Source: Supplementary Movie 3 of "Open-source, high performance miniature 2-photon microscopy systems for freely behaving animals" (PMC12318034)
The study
The authors build a head-mounted two-photon microscope of about 4 g for mice and test it in several brain regions while the animals move freely.

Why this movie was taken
It is the deep-imaging test. An adult mouse received AAV-syn-jGCaMP8f (calcium sensor, brighter when calcium rises) in the dentate gyrus; cortex above the hippocampus was removed and a window implanted, leaving the hippocampus intact. Top left: the granule cell layer of the dentate gyrus, about 620 µm deep, in greyscale, motion-corrected, with a ~1 s rolling average, ~0.5 s maximum projection and a filter against a striping artefact. Top right: behaviour camera over a chamber of about 38 × 28 cm, with the animal's recent path coloured by speed. Below: activity traces of individual regions of interest, then running speed, both filling in over time. The printed clock runs from about 0.6 to 621 s (the paper calls the session 20 min). No scale bar; free-behaviour fields were about 308 × 308 µm.

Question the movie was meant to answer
Can calcium signals of individual cells be followed at this depth while the mouse moves, and what do they look like over time?

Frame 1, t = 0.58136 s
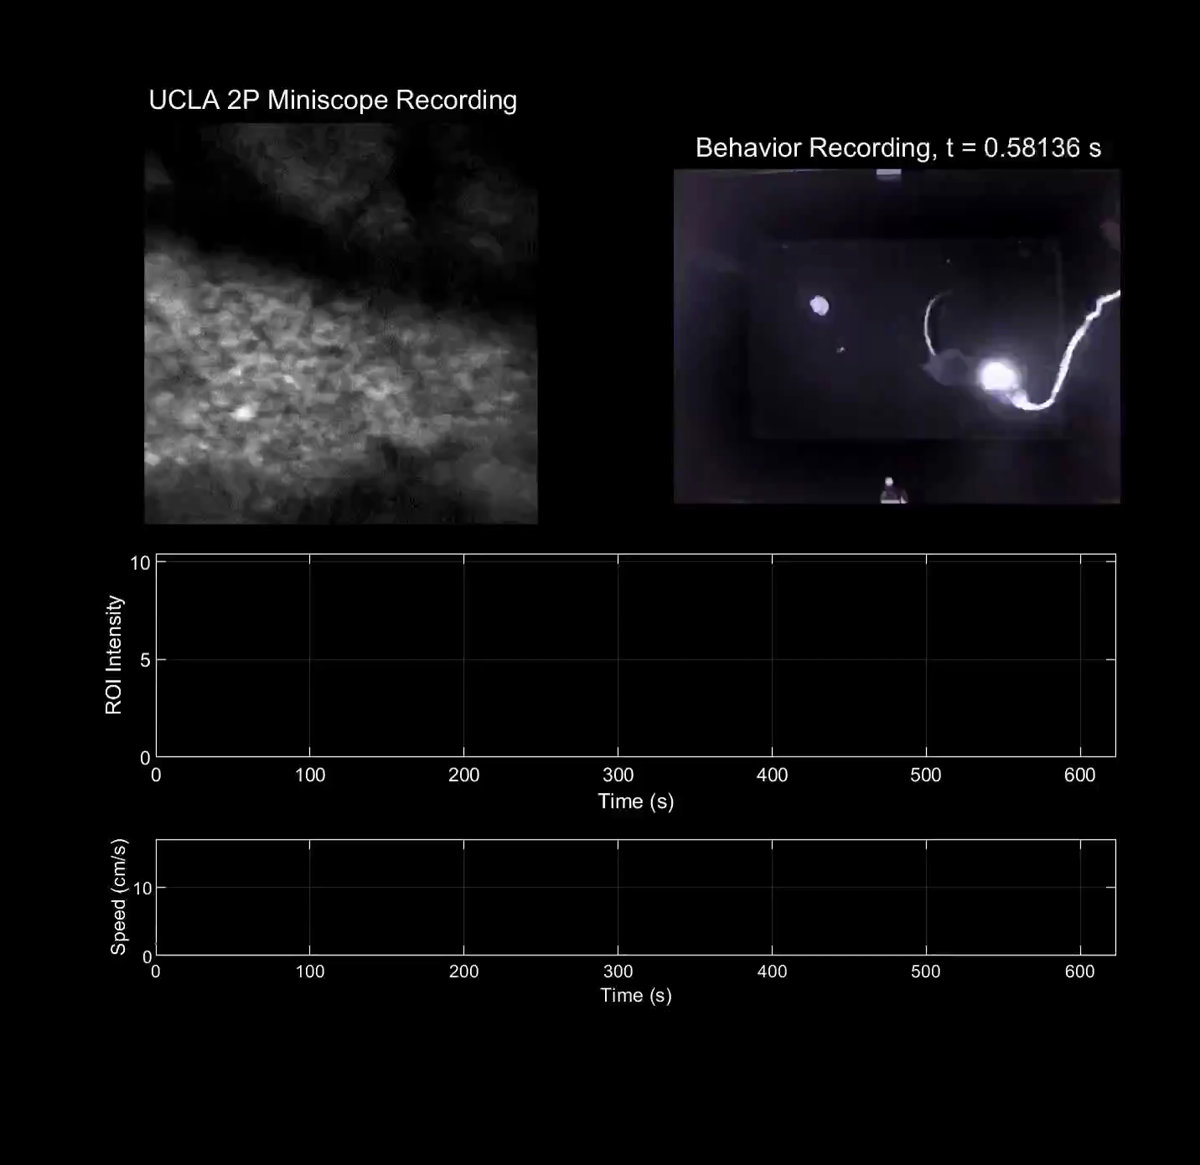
The dentate gyrus is the hippocampus's input gate. Its granule cells receive entorhinal input on their dendrites and send mossy fibres to CA3. In other recordings, strong local inhibition and a hyperpolarized resting potential keep most of them silent, so only a few fire at a time, which is thought to help separate similar experiences. When a granule cell fires, calcium enters through voltage-gated channels and jGCaMP8f brightens. The synapsin promoter is neuronal but not granule-cell-specific, so an occasional interneuron could contribute. The test is whether single cells' transients can be followed while the mouse moves; the ~1 s averaging will blur the sensor's fast kinetics.

The granule cells form a broad, densely packed band of small somata crossing the field, flanked by darker zones, probably the cell-poor molecular layer or hilus; the frame does not say which is which. Most somata glow at a similar modest level, best read as resting sensor fluorescence. One cell in the lower part of the band stands out and may be active, but high sensor expression would look the same in a single frame. The mouse stands in the chamber with its tethered, lit headpiece on. The activity and speed traces are still empty, so neither firing nor locomotion can yet be judged.

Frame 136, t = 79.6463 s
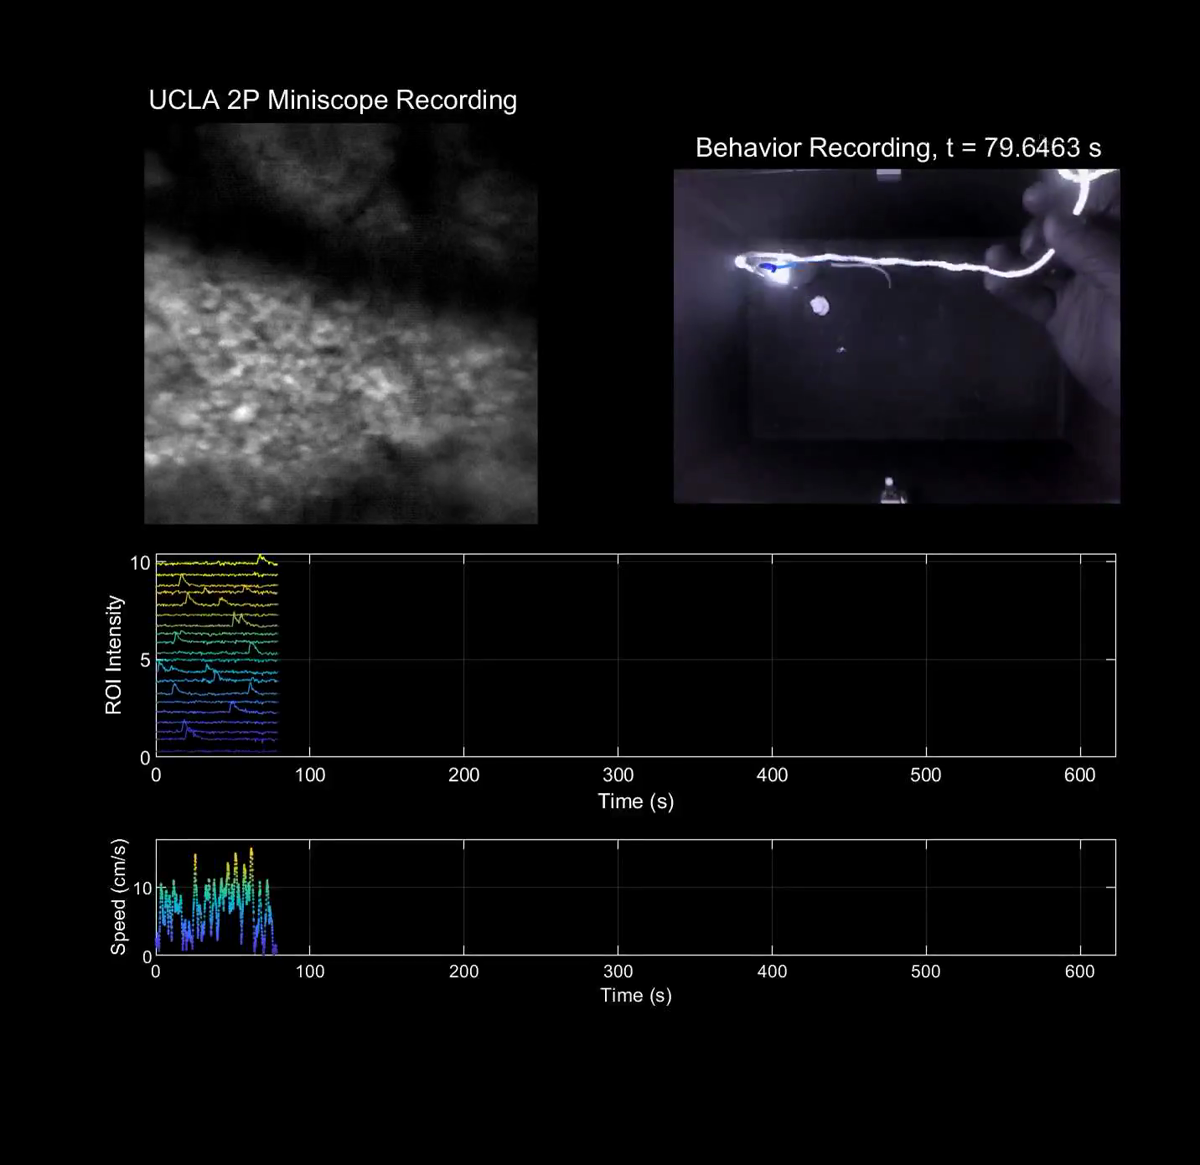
Individual neurons in and beside the granule cell layer now show calcium events while the mouse explores. Thirteen of the 20 plotted cells produce one to three transients in 80 s, while the others stay essentially flat. Their timing is scattered, with a loose group near 12-20 s and others around 40, 50, 60 and 68 s. Brain motion would tend to disturb many traces together, so this staggering favours separate firing episodes, and the transients appear in the image as compact spots about the size of a soma. One active cell, with events near 21 and 42 s, lies outside the band, in dimmer tissue across the dark strip. It is probably another neuron type, such as a hilar cell, since the synapsin promoter is not granule-cell-specific. The scarcity fits sparse coding, although the plotted cells may have been selected for activity.

Most events rise steeply and decay over several seconds, longer than jGCaMP8f kinetics or 1 s averaging alone would explain. Spike bursts or slow calcium clearance in sensor-loaded cells are probable causes.

The mouse runs along the walls in bouts reaching about 15 cm/s, then nearly stops. Transients occur in both faster and slower periods, so no simple speed coupling is evident. The standout cell stays bright throughout, which now favours high resting sensor signal over a brief firing event.

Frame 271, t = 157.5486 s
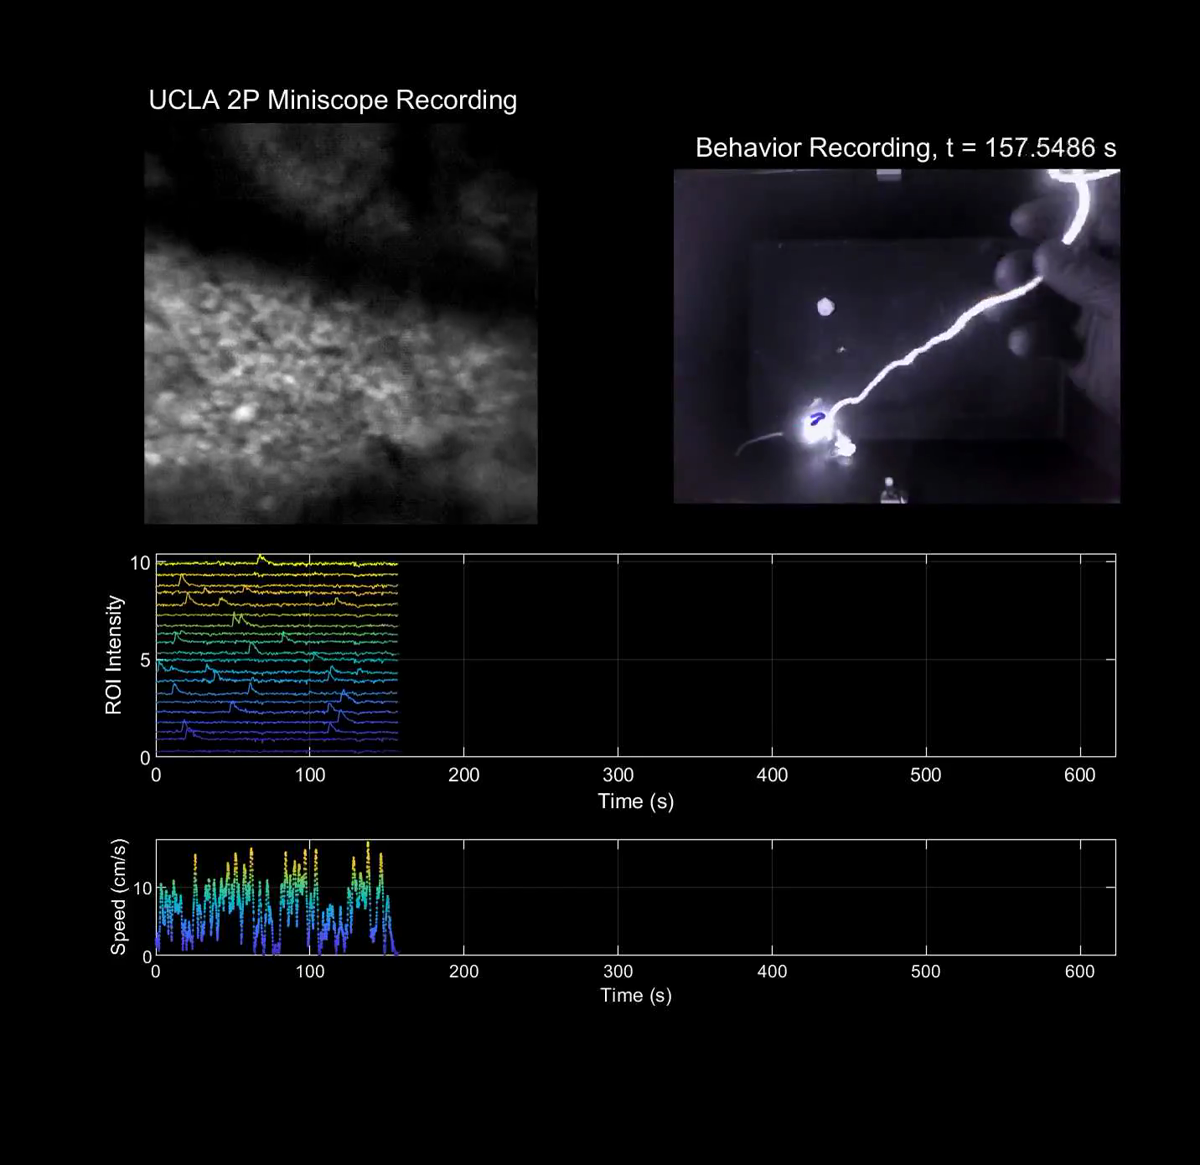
A group of plotted neurons fires within about ten seconds, then the cells go nearly quiet. After isolated transients near 83 and 104 s, seven cells rise between about 112 and 122 s. Four of them rise almost together near 112-114 s and the other three follow one by one. Five had fired earlier, mostly at different times, so the same neurons are being re-recruited in a new combination. The near-simultaneous four suggest a brief shared input, and their slow decays, seen in only some cells, argue against a shared motion artefact. Motion looks different: near 131 s, soon after running resumes, the whole layer dims by about a fifth and many traces dip together, probably a short focus shift. One small rise near 132 s falls inside it and is uncertain.

The cluster falls in a slower stretch, mostly below 8 cm/s, while the faster runs before and after it carry few events. Because earlier transients also occurred during running, high speed alone is neither necessary nor sufficient. Shared entorhinal input tied to place, cues or arousal, or a brief easing of inhibition, could recruit these cells; one cluster cannot distinguish them. The somata return to the same places after the dip and the standout cell stays bright, again suggesting high baseline signal.

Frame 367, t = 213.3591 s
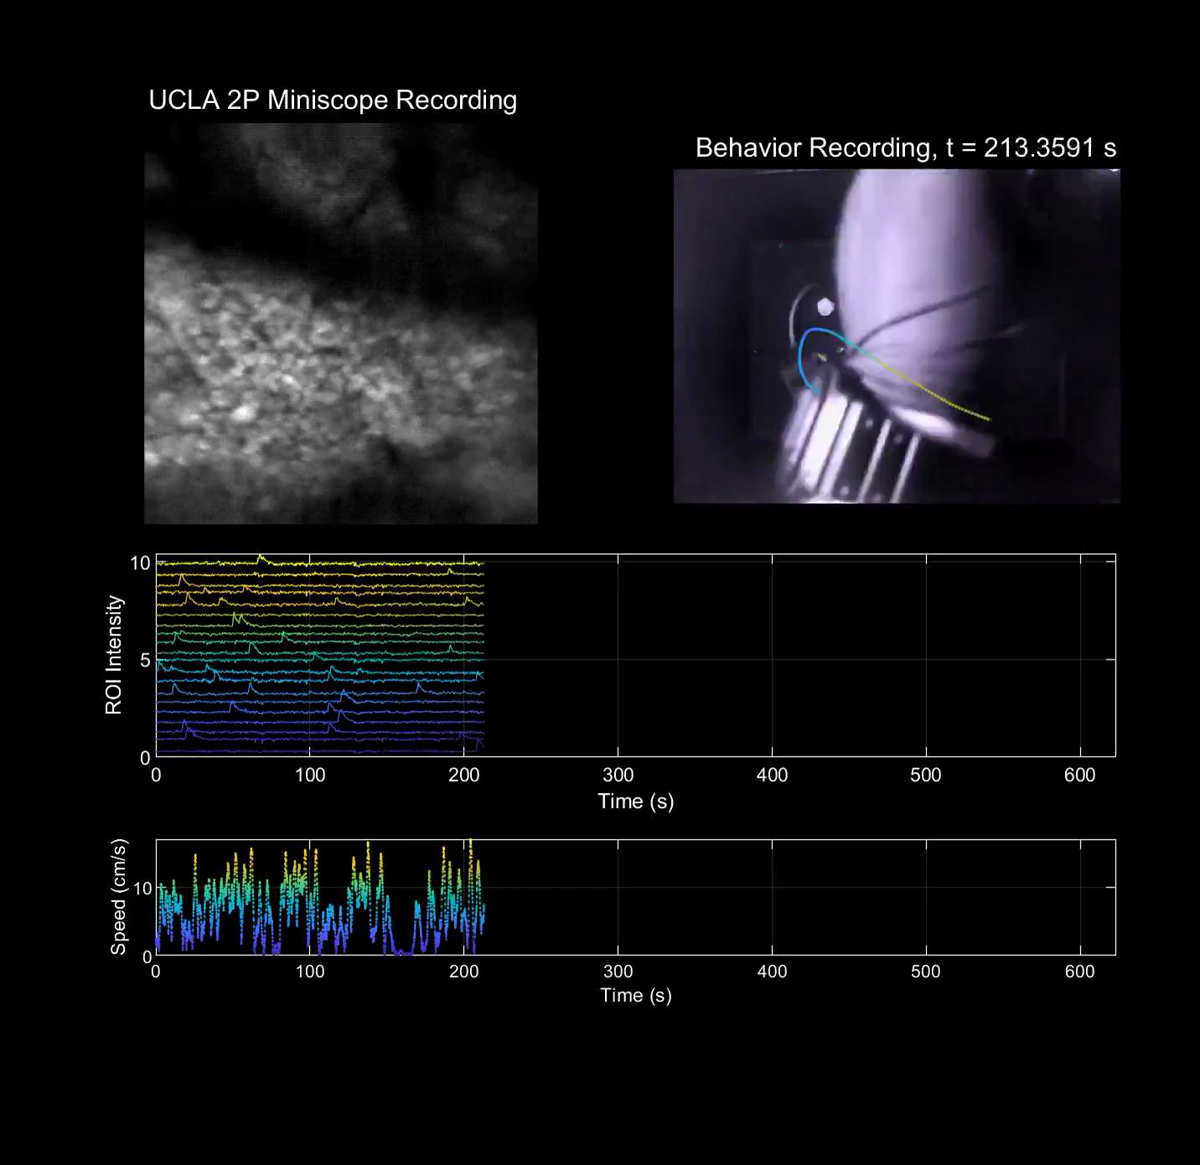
The plotted cells stop firing while the mouse is still, then fire again one after another as it moves. From about 153 to 167 s, with speed near zero and the experimenter handling the tether, none of them shows a clear transient. The layer is not completely silent, however: at least one unplotted spot at the edge of the band brightens modestly near 158 s, with the usual fast rise and slow decay. One plotted cell rises near 170 s as the mouse moves off. Six more follow between 190 and 210 s, in two near-simultaneous pairs near 191 and 209 s with single cells between, amid runs reaching roughly 17 cm/s, so fast running can also carry events.

Some cells are repeat responders, while two previously flat ones now show their first clear events. A silent cell is therefore not necessarily dead or unable to report calcium. Renewed entorhinal drive during exploration, carrying place or cue information, could recruit these cells, but arousal from the handling could contribute, and one short pause may be quiet by chance. The somata stay in register despite running and cable handling, supporting single-cell tracking.

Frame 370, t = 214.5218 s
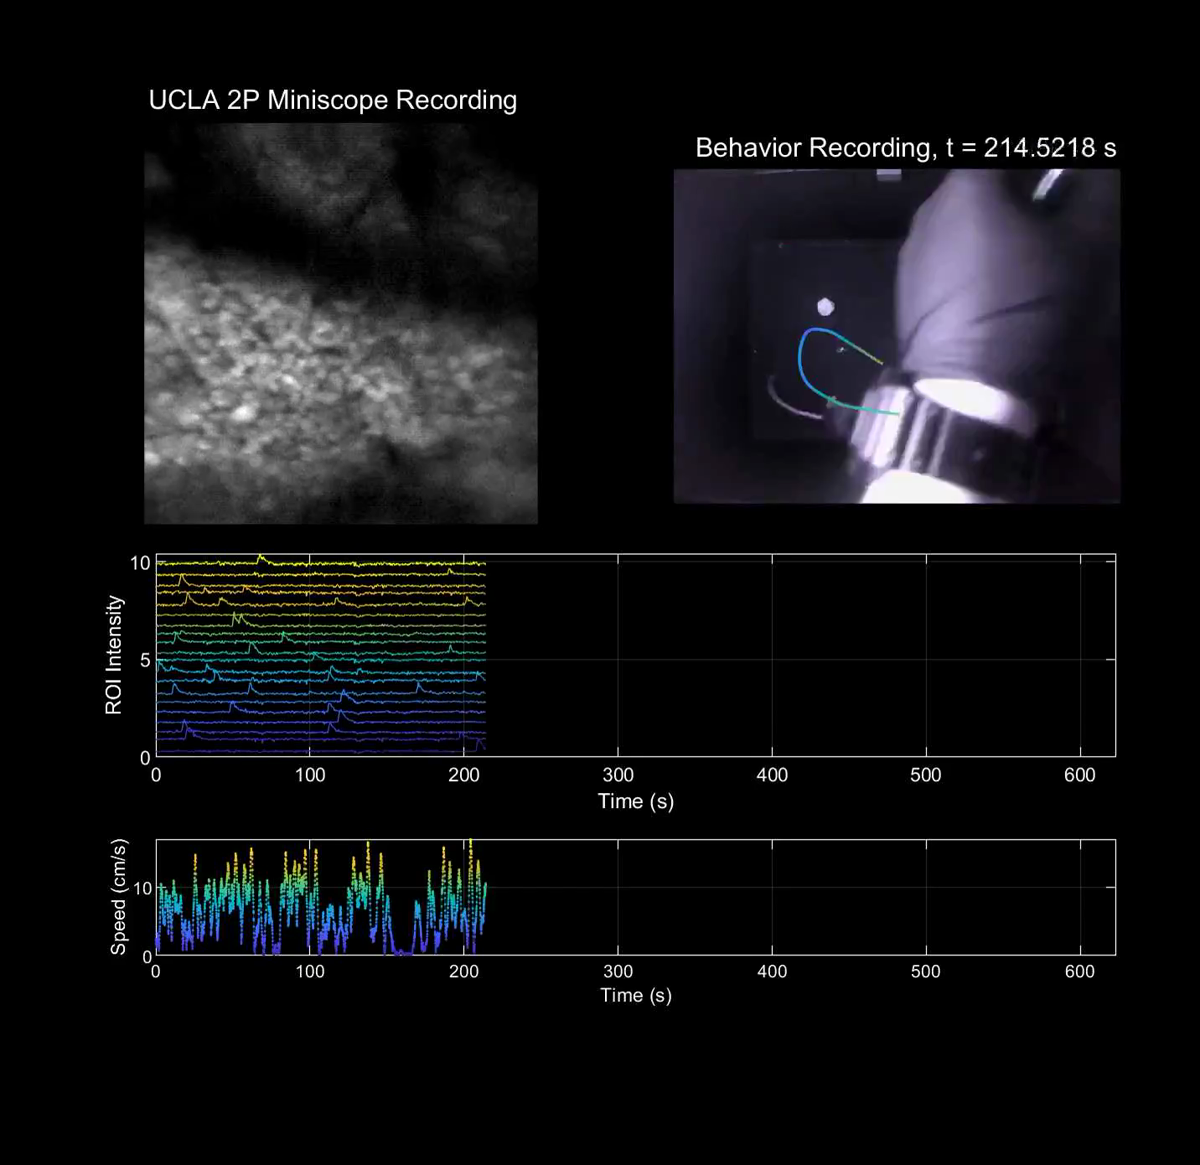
Little changes in the granule cell layer over this 1.2 s. The mouse completes a U-turn, slowing through the bend and then speeding up to roughly 10 cm/s. No plotted cell clearly starts a new transient during the turn, and the image shows no newly bright soma.

The two cells that rose near 209 s, including the lowest trace, appear to be past their peaks and declining. This would fit calcium being pumped out and buffered after a brief burst, although so short an added stretch of trace cannot give a decay time.

The turn changes heading and visual input, which could alter entorhinal drive, but most granule cells would be expected to stay silent through any single manoeuvre. One second without an onset is therefore weak evidence either way. The somata keep the same arrangement and the standout cell stays equally bright, so the turn and the nearby tether handling have not visibly shifted the tracked cells.

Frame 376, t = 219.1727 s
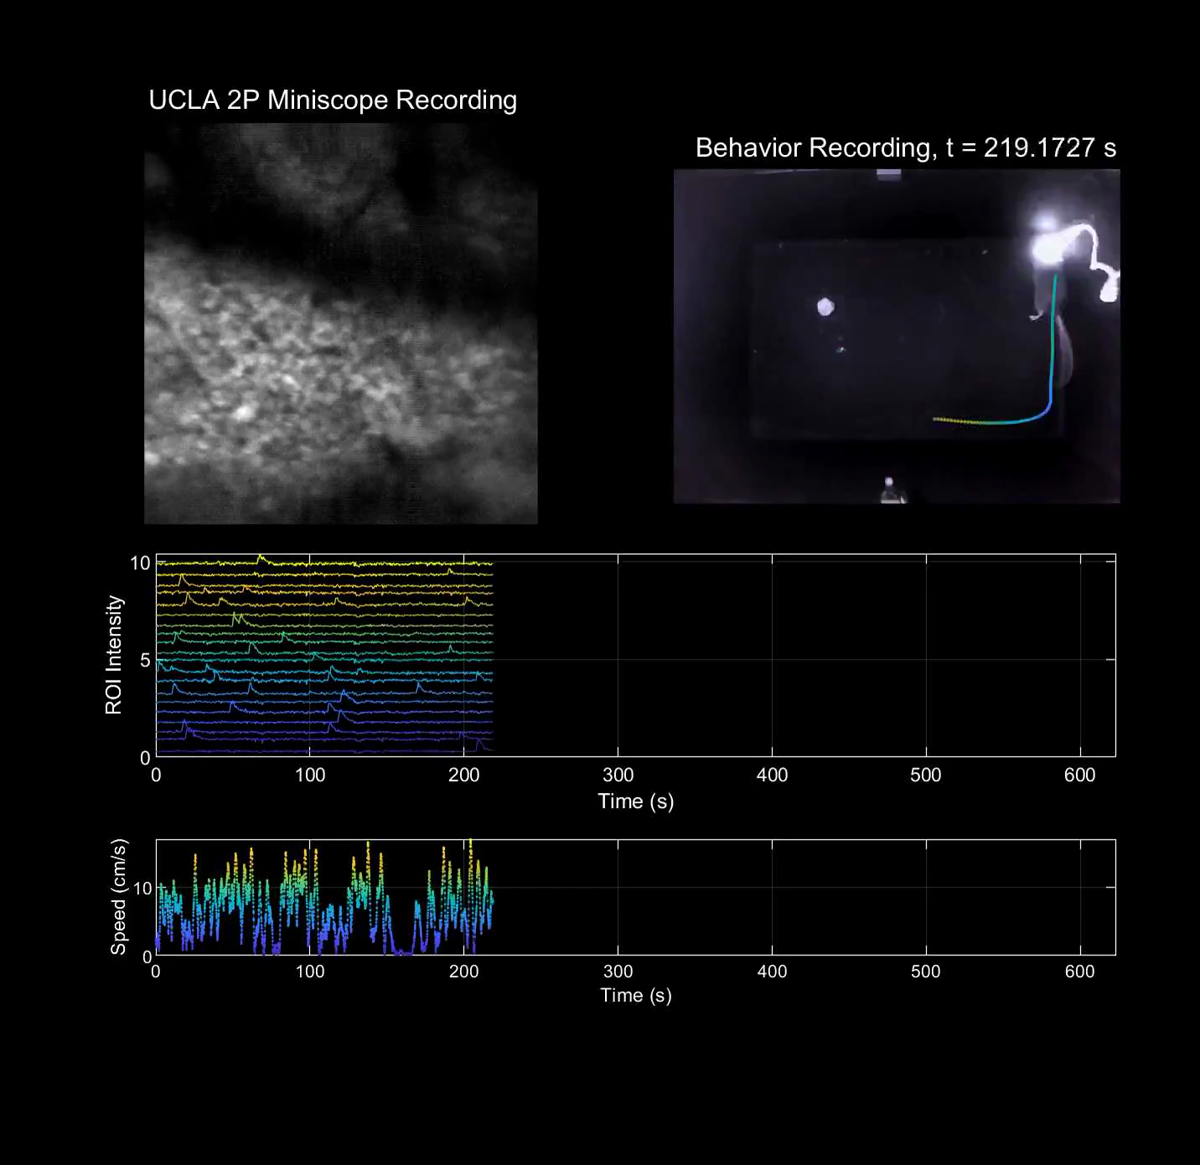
The granule cell layer stays quiet as the two cells that fired near 209 s finish recovering. Their traces, including the lowest, are back close to baseline, so their calcium took roughly 5-8 s to clear. That matches the slow decays seen earlier and probably reflects extrusion and buffering after a burst.

No plotted cell clearly starts a new transient while the mouse runs along one wall at up to about 13 cm/s, slows through the corner, then follows the next wall at about 8 cm/s. Fast running, a sharp turn and new wall views therefore did not visibly recruit these cells on this pass. Sparse firing predicts many such passes, but about five seconds cannot exclude place tuning, and unplotted cells may have fired.

The experimenter's hand leaves without an obvious response, weak evidence against a strong handling effect. The somata keep their arrangement, and the standout cell remains bright.

